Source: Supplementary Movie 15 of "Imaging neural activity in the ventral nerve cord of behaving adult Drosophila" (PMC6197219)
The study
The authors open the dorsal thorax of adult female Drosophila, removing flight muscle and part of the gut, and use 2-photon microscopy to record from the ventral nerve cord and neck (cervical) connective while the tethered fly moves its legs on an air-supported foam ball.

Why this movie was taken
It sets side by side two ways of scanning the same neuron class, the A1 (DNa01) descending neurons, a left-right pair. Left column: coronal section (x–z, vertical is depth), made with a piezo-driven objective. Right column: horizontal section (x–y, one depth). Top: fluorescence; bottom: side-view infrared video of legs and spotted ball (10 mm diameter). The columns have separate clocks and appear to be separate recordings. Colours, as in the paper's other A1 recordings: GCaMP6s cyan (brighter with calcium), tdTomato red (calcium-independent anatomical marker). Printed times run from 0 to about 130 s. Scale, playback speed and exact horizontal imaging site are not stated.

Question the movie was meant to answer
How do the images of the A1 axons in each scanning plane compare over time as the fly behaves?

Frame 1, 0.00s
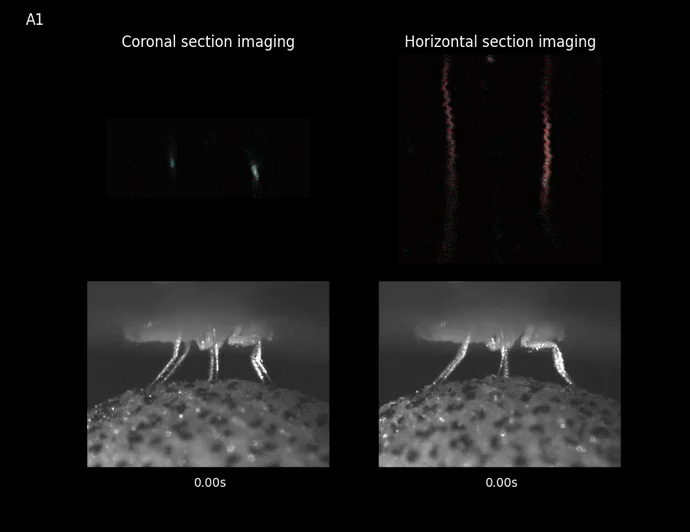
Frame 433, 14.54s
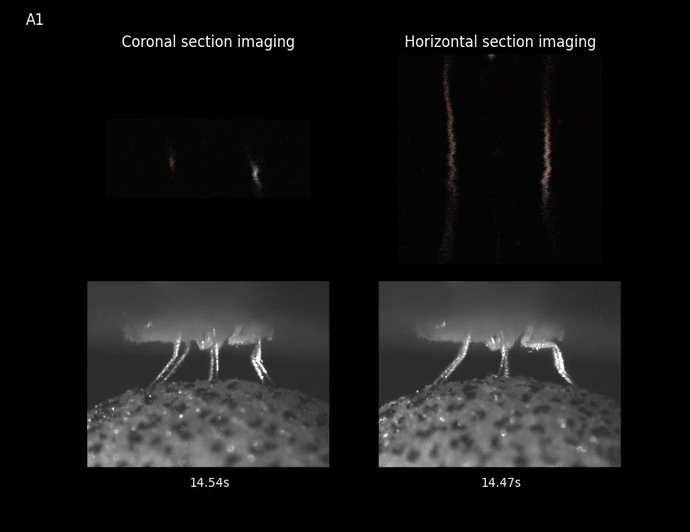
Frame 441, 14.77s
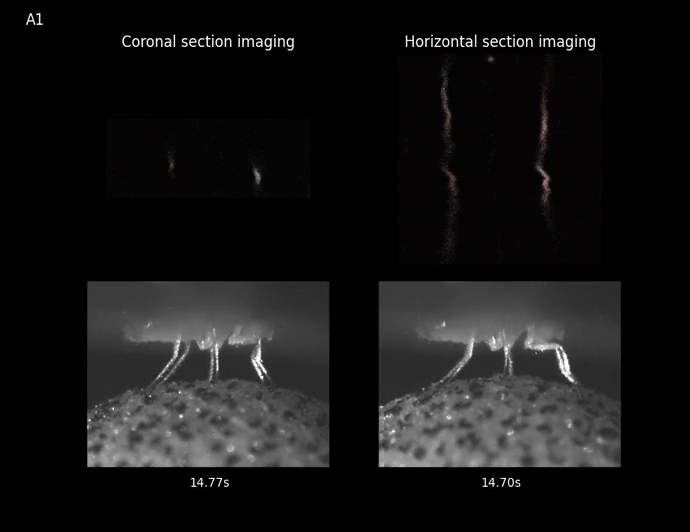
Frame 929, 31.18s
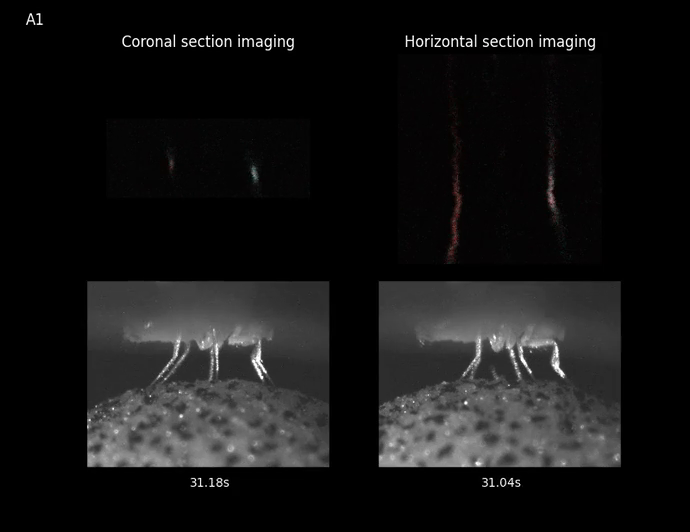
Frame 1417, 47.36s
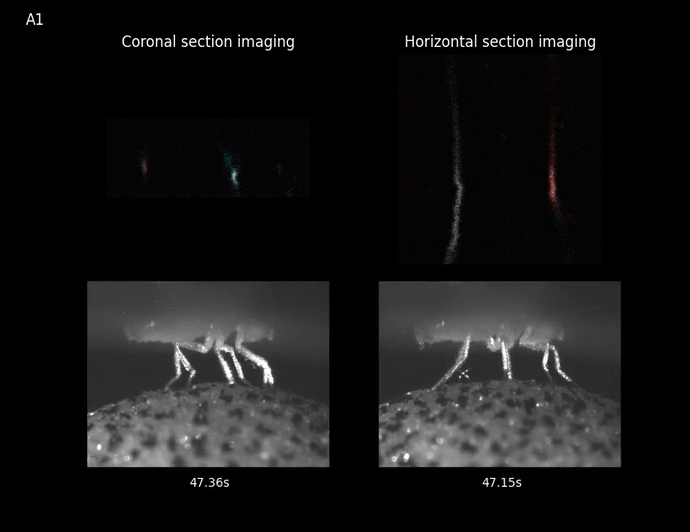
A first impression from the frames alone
Resting A1 calcium takes different levels in different stands. Seen, per the notes: during stands this axon's GCaMP6s/tdTomato ratio is about 1.1 (first 40 s), 0.4 (about 74-82 s), 0.7 (about 94-100 s) and 0.3 (about 108-117 s), with tdTomato nearly constant. The contact sheets agree: it is pale at first, clearly tdTomato-rich at 74-82 s, intermediate at 101 s, and tdTomato-rich again at 108-112 s. The pair's resting bias also reverses. Known: a fixed expression difference or monotonic bleaching cannot rise again, and indicator decay is too short to set a level for many seconds. Inference: tonic firing depends on posture, recent behaviour or internal state, so A1 may carry a persistent posture or heading bias while the fly stands.

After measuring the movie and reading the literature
Steering neurons rest at different levels between walks
In one tethered fly, the calcium level of a steering (DNa01) axon during standing differed from one stand to the next by more than its jitter within a stand, more than leftover indicator signal readily explains, but whether this is a steering signal is untested.

The cause of this effect cannot be tested here: there are no spikes, no calcium-insensitive control, and no turn readout in this movie. What can be tested is whether the resting levels differ, and they do.

DNa01 (A1) neurons are a left-right descending pair linked to walking and ipsilateral turning. In the coronal recording the axon named by the first reader settles at green/red 1.09, 0.40, 0.37, 0.60, 0.29 and 0.68 in six stands, while its red marker varies 1.2-fold and green 3.5-fold. Twelve of 15 pairs of stands differ by more than three within-stand SDs. Its partner does not pass that test in any of 15 pairs. In the horizontal recording of the same animal both axons do, in 23 and 26 of 28 pairs. The higher side changes once in the coronal recording and several times in the horizontal one, with two near ties.

Leftover indicator signal shapes the start of each stand, but not all of it. The axon holds 1.09 for 40 s and about 0.68 for 8 s, yet elsewhere decays within seconds to 0.37 or 0.60. Separate plateaus fit better than one shared baseline, strongly for the coronal right axon (residual 0.88 against 11.99) and by two- to five-fold in the horizontal recording. Short stands could still be carry-over. Levels correlate with depth between coronal stands (r 0.66) but not within them, and the horizontal ratios are similar along most of the axon. Side-view leg posture does not predict level, in a weak test.

Supplementary Movie 11, the only other A1 movie opened with traces, partly repeats it. The higher side matched the last turn in three of three stands, but some traces were still falling by 2-7 %/s, so memory of the turn and slow decay are not separated. dMAN ascending neurons also show different, decaying levels between stands, so this is not special to DNa01.

A side-specific ongoing drive is the best explanation, inferred and not shown. The paper plots such levels in Fig. 5c, and Fig. 5d,e averages outlast the turn, without remark in the passages read. The nearest paper reports latent, odour-evoked steering drives in immobile flies for DNa02. What is left as new is unprompted, stand-to-stand differences in DNa01 in one animal. The authors' 8784 s of A1 recordings could settle whether level follows the last turn, predicts the next, or is decay.

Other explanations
1. Leftover indicator signal: explains the first seconds of every stand and may explain the short ones (about 4 s) and much of Movie 11 (shared tau <=10 s there: left RSS 5220 v 3590; right 14100 v 4860). It does not explain a 40 s stand at 1.09, or 0.68 held for about 8 s against decay to 0.37 and 0.60 with tau 1.2-1.6 s. About 15% as the main cause.

2. Depth, focus, motion: across six stands right level correlates with depth (r 0.66), against my reading. Within stands the slope is about zero (-0.0011 +- 0.0012 per px), and the horizontal plane repeats the effect with similar ratios along the axon. About 8%.

3. Leg posture: distance between side-view postures does not predict level distance (Mantel p 0.33-0.86, 6 and 8 stands; weak test). Two similar postures gave right 0.29 and 0.69. Neck, abdomen and muscle force unseen. About 10%.

4. Non-spiking calcium change: untestable here. About 7%.

5. Display scaling or bleaching: the axons move differently in one image and levels recover late. About 2%.

6. Arousal common to both axons, or other: sides diverge, so not arousal alone. About 3%.

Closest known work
Nearest: PMC12279373 (opened in passages). Same: records DNa01 and DNa02; DNa02 keeps lateralised 'latent steering drives' when the fly is immobile. Differs: that test is DNa02 with odour stimuli, on top of hyperpolarisation at stops; an example shows DNa01 also hyperpolarised in a brief stop. Left as new: unprompted differences between stands in DNa01 axonal calcium, lasting seconds to 40 s, in one animal.

PMC9605690 (opened in passages): population activity at rest just before walking moves along the two walking directions; derivative-based, not per-stand levels.

PMC4917559 (opened in passages): silkmoth flip-flop descending neurons, long-lasting, pheromone-triggered, linked to turning.

PMC12778575 (opened in passages): DNa02 and DNg13 steering, nothing matching found. PMC10076225 and PMC6018430: not opened.

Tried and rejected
Common-baseline decay (rejected for long coronal-right stands; less decisive for coronal left, horizontal with tau 10 s, and Movie 11). Depth within stands (no slope), between stands (r 0.66, not excluded by itself). Leg posture (no relation, weak test). Position along the axon (small, except edge bands). dMAN as a quiet comparator: failed, because its stands also differ and decay. MDN movie: fly mostly walking in the stills seen, not measured. Turn direction in this movie: not attempted, ball moves too far between kept frames. Dropped from my first version: reversal as a repeated coronal finding, a plateau in every Movie 11 stand, and F statistics as evidence.

